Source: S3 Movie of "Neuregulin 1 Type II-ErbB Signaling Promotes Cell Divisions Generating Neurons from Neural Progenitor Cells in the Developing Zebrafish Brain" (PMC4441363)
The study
The authors use transgenic zebrafish embryos, an ErbB kinase inhibitor (AG1478), morpholino knockdown and live confocal imaging to study how ErbB signalling relates to cell division and neuron production in the optic tectum, a midbrain region.

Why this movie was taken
It follows the optic tectum of a living embryo treated with AG1478, after the drug was removed. In the main protocol embryos were in 30 µM AG1478 from about 26 to 45 hours post fertilization, then washed; the exact times for this movie are not given. The line is not named in the caption; from the colours, green is probably a GFP reporter of post-mitotic neurons (pou4f1 or neurod) and red probably neurog1:nRFP, nuclear RFP in some neural progenitor cells and strongly in skin pigment cells. Single panel, basal at top, apical at bottom; NL, neuronal layer; SVZ, sub-ventricular zone; asterisk, pigment cell in the skin. Frame interval and scale are not stated. The first frame appears corrupted.

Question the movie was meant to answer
What happens to the labelled cells after the inhibitor is removed, and where in the tissue?

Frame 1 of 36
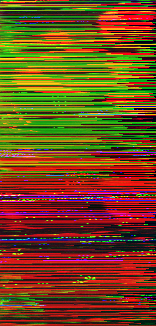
The optic tectum at this stage is a neuroepithelium that turns dividing progenitors into neurons along its apical-to-basal axis. Progenitors normally divide at the ventricular surface, and some neurogenic progenitors also divide away from it, in the sub-ventricular zone; comparable non-apical progenitors in the zebrafish spinal cord make two neurons from one division [PMC5356445]. Cells committed to a neuronal fate switch on neurog1, probably reported here by nuclear RFP, then leave the cell cycle, sometimes after one more division, settle basally and turn on post-mitotic genes such as pou4f1 or neurod, the likely source of the GFP. Neuregulin 1 is a ligand that activates ErbB receptor kinases, and AG1478 blocks that kinase activity. Because the inhibitor is generally reversible, washing it out asks whether the halted signal can resume, and whether held-back progenitors then divide or differentiate, and in which layer.

Scan-line corruption hides the tissue in this frame, so neither the layering of neurons and progenitors nor the starting balance between the two reporters can be read yet.

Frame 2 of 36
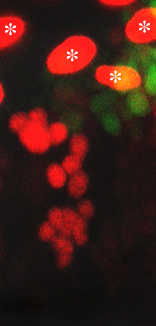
This is the first readable view of the tectum, and it suggests that soon after inhibitor removal many neurog1-positive cells have not yet become neurons. About twenty rounded RFP nuclei lie in a basal clump, a short chain and a more apical cluster, and none clearly carries GFP. GFP marks only a few cells on the basal side, under the skin, where the neuronal layer should be.

The apical-most tissue holds almost no labelled nuclei, so many of the RFP cells have probably already left the ventricular surface and may lie in the SVZ. Basal nuclei are brighter, which could mean that stable RFP builds up as cells mature, though imaging depth could also do this. Tight clusters might be sister cells or progenitors stalled together. The very bright, large asterisked cells are skin pigment cells; GFP overlap on one is probably superposition.

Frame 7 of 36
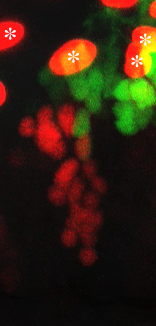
Neuronal differentiation is under way after washout, and it is concentrated at the basal side. GFP rises steadily over the interval: the few faint cells under the skin become two groups of about a dozen in all, and the earliest ones brighten most. This fits cells turning on a post-mitotic gene and accumulating GFP, although neurons drifting into the imaged volume could add to the count.

The most telling cell lies at the basal end of the RFP chain. An RFP nucleus there separates from its neighbours, elongates along the apical-basal axis and now shows weak GFP in the same outline, just apical to a stronger GFP cell. It may be a neurog1-positive cell becoming a neuron with stable RFP lingering, though it has not moved basally, and overlap with a GFP cell at another depth could mimic co-expression.

The other RFP nuclei rearrange, and crowding prevents a secure call of any division. The apical cluster looks dimmer, but the background dims with it, so this need not mean lost neurog1 activity. Shifting GFP overlap on the pigment cells supports superposition. ErbB recovery is plausible, but without an inhibitor-maintained control this could be differentiation that never stopped.

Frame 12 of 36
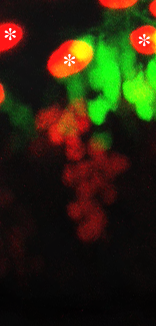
Differentiation keeps building in the neuronal layer and begins to appear at the level of the neighbouring neurog1-positive clump. The basal neurons accumulate much more GFP and stretch along the apical-basal axis, probably extending processes as they mature. The cell just apical to them becomes strongly GFP-positive and separates from the RFP clump that had overlapped it.

The double-positive cell I flagged earlier gains GFP, but its two signals now pull apart: the GFP body lies to the basal side and the RFP nucleus to the apical side, overlapping only partly. This weakens the progenitor-to-neuron reading and makes two cells at different depths more likely. GFP also appears over RFP nuclei within the basal clump, while their RFP holds nearly steady; these could be cells starting the post-mitotic reporter or a neuron at another depth. Faint GFP cells also emerge beside the clump.

The apical RFP column shortens as its apical-most nuclei shift basally by one or two nuclear diameters, while the nearby pigment cell hardly moves. This suggests migration rather than whole-tissue drift. One nucleus at the clump's apical edge is small, compact and bright for a single frame, as a mitotic nucleus would be, but no separating pair follows, so progenitor proliferation remains unresolved.

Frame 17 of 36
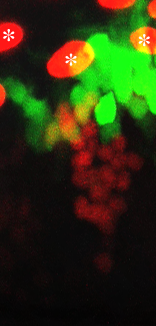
Neuronal differentiation now sweeps through the basal clump of neurog1-positive cells, while the more apical nuclei remain GFP-negative. Several clump nuclei gain GFP progressively while keeping nearly all their RFP, and the GFP chain beside them brightens, which makes chance overlap with a neuron at another depth less likely. Persistent nuclear RFP is expected if the protein outlasts neurog1 expression, so it marks where these cells came from.

The apparent double-positive cell followed earlier resolves into two cells. An RFP nucleus slides out to the side over two or three frames and remains RFP-only, leaving a GFP cell without RFP just apical to the same bright neuron. That is too abrupt for RFP decay and fits overlap in depth, so this cell no longer counts as a progenitor becoming a neuron. Another cell at the apical edge of the neuronal layer gains GFP, with only a fleeting red tint.

One RFP nucleus behaves differently: it stretches out of the apical end of the column, detaches and moves about two nuclear diameters towards the ventricle. This qualifies my earlier picture of basal migration. It could be a progenitor nucleus travelling apically before mitosis, but no division is visible. The apical nuclei also spread and resolve better, so apparent extra nuclei do not prove proliferation.

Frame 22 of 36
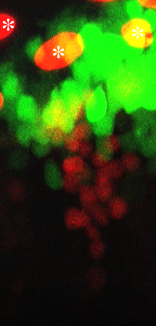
Neuronal differentiation now covers much of the basal clump, and GFP begins to appear deeper, at the level of the neurog1-positive column. The clump's most basal nucleus, still mainly RFP-positive at the start, becomes strongly double-positive late in the interval, as its neighbours gain still more GFP. A new weak GFP cell also appears apical to the GFP cell followed earlier. It lies between RFP nuclei and only partly overlaps them, so differentiation may be reaching the SVZ side, but this cell does not itself show a progenitor switching on GFP.

Beside the column, a cell about two nuclear diameters apical to the clump brightens steadily in GFP without visible RFP. Differentiation is therefore not simply a contiguous front. This cell may have carried little neurog1 reporter or lost its RFP, or it may have drifted into the imaged volume.

The lone RFP nucleus moves about one more nuclear diameter apically and fades, then a second leaves the column's tip along the same path. Arriving separately, they are not evidence of a division. The faint dark line at the ventricular edge also shifts apically, so stretching of the tissue contributes. Both could be progenitor nuclei moving apically before mitosis, but passive spreading remains possible.

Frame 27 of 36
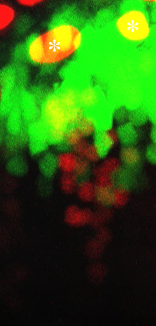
Neuronal differentiation now takes hold within the neurog1-positive column itself, probably in the SVZ. The clearest case is a round RFP nucleus on its flank: its GFP rises several-fold in the same outline while its RFP stays almost constant, which is what a neurog1-positive cell turning on a post-mitotic gene should look like if RFP is stable. A second nucleus midway down acquires weaker GFP, while nearby nuclei, including some more basal ones, stay RFP-only. Cells therefore seem to turn on the post-mitotic reporter on individual schedules, before reaching the neuronal layer.

The GFP cell at the column's basal end becomes bright, but an RFP nucleus beside it keeps its own position and brightness, so the two are probably overlapping neighbours. Nuclei at the clump's apical edge gain GFP too. GFP-only cells emerge and brighten beside the column; they may carry little neurog1 reporter, or may be neurons drifting into the imaged volume.

The most apical nucleus stops moving apically, holds its place and at the end shifts slightly basally, about as much as the pigment cells, which looks like tissue drift. It brightens in the last frame, but no division is visible. Differentiation clearly continues after washout; renewed proliferation is still unproven.

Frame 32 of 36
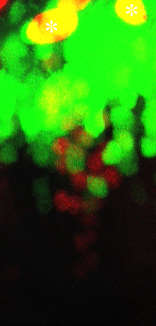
At least one neurog1-positive progenitor now divides apically while neuronal differentiation continues in the SVZ-side column. The most apical RFP nucleus becomes a narrow, bright plate along the apical-basal axis; one frame later two small elongated nuclei lie side by side, just over a nuclear diameter apart, each with roughly half its RFP, and both then round up as a close, GFP-negative pair. That sequence fits condensation, separation and re-formation of sister nuclei, with a cleavage plane roughly along the apical-basal axis. It also fits the earlier apical movement being pre-mitotic, although the nucleus waited several frames before dividing. The nucleus just basal to it compacts at the same time and a second pair follows, but two nuclei were already there, so rearrangement may explain it. The ventricular edge has passed out of view, and the division lies about three nuclear diameters or more short of it. Without an inhibitor-maintained control, division cannot be credited to restored ErbB signalling.

In the column, the mid-level cell becomes mainly GFP-positive without joining the neuronal layer, as its GFP rises over lingering or overlapping RFP, and another nucleus on its basal side gains GFP. A GFP-only cell on the flank brightens fastest, so its reporter is probably accumulating rapidly, though movement into the focal volume could contribute. Pigment cells and column both shift basally, indicating tissue drift.

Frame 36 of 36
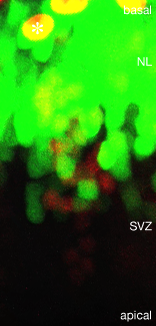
Neuronal differentiation carries on to the end of the movie, and the GFP-negative progenitors remain as a small apical group. In the column, the mid-level cell becomes strongly GFP-positive, an RFP nucleus just basal to it starts to show GFP, and so, weakly, does one just apical to it. Cells nearer the neuronal layer become so GFP-rich that their RFP hardly shows. Only a few RFP-only nuclei remain there. GFP-only cells on both flanks also brighten, so the post-mitotic reporter now reaches the SVZ.

The two apical pairs persist, and the more basal one spreads apart, leaving four faint RFP nuclei. None has gained GFP, so the daughters of the division I described have not yet visibly begun to differentiate. A second division becomes more plausible, though rearrangement remains possible. The labels place these nuclei just apical to the SVZ mark and short of the apical end, so I favour division in or near the SVZ over a surface mitosis.

Washout is thus followed by neuron production and at least one progenitor division, but this movie alone cannot attribute either to restored ErbB signalling.

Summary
In the optic tectum, neurogenic progenitors that express neurog1 become neurons, settle basally and switch on post-mitotic genes. AG1478 blocks ErbB kinases, and this movie begins after its removal. Times are frame numbers because the interval is not given, and I assume the probable reporter identities. If sampling matched the two companion washout movies (about 16 to 25 min per frame), it spans roughly 9 to 15 h.

At frame 2, about twenty neurog1-RFP nuclei lay apical to a few GFP-positive neurons. By frame 7, GFP had risen in the neuronal layer. An apparent double-positive cell beside it came apart by frame 17 into a GFP cell and an RFP-only nucleus, so it was probably overlap in depth. The basal clump of RFP nuclei turned double-positive between frames 12 and 22 and kept most of its RFP. From about frame 22, GFP also appeared deeper, and individual column nuclei gained it, most clearly one on the flank (frames 22-31). By frame 36 few RFP-only nuclei remained there, so the labelled pool was probably converting to neurons faster than it was replenished.

Meanwhile, RFP nuclei left the column's apical tip (frames 13-22). One divided at frames 28-29, leaving GFP-negative daughters in a small apical group.

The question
The movie answers this partly. After washout, many neurog1-positive cells probably become neurons, first beside the neuronal layer and later in the SVZ-side column; frames 12, 17, 22, 27 and 36 show this best. The clump and the flank nucleus pass from RFP-only to double-positive, with GFP rising several-fold over nearly constant RFP; some other overlaps are neighbours at different depths. Some progenitors stay GFP-negative. At least one divides in or near the SVZ, about three nuclear diameters or more short of the ventricular edge, which is visible only as a faint dark line in earlier frames. Companion movies of two other washed-out embryos also show SVZ divisions, but so does an untreated one. The movie cannot show that restored ErbB signalling causes either event, because it has no pre-washout baseline or inhibitor-maintained embryo.

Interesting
First, column cells switch on GFP before reaching the neuronal layer, while some more basal neighbours stay RFP-only (frames 22-36). Neuronal commitment may follow each cell's own history rather than its position. I am fairly confident of the pattern. Sparse labelling and three-dimensional tracking of single cells, with time since last division, would test it.

Second, GFP-only cells appear beside the column without visible RFP (frames 18-36). They could come from progenitors with little neurog1 reporter, have lost their RFP, or have drifted into view. Loss is the least likely, because clump and flank nuclei keep their RFP for many frames. Photoconverting progenitors before washout and following them in full z-stacks would separate these.

Third, an RFP nucleus moves apically out of the column (frames 13-19), waits about nine frames and then divides short of the ventricle (frames 28-29). In zebrafish retina, a rapid apical movement leads directly into mitosis [PMC2791877], so this pause is unusual and may mean the movement is not a strict pre-mitotic run. I am confident of the division, less so of its link to the movement. Membrane and histone labels with a ventricular marker, plus phospho-histone H3 staining in washed-out, inhibitor-maintained and untreated embryos, would test this and its ErbB dependence.

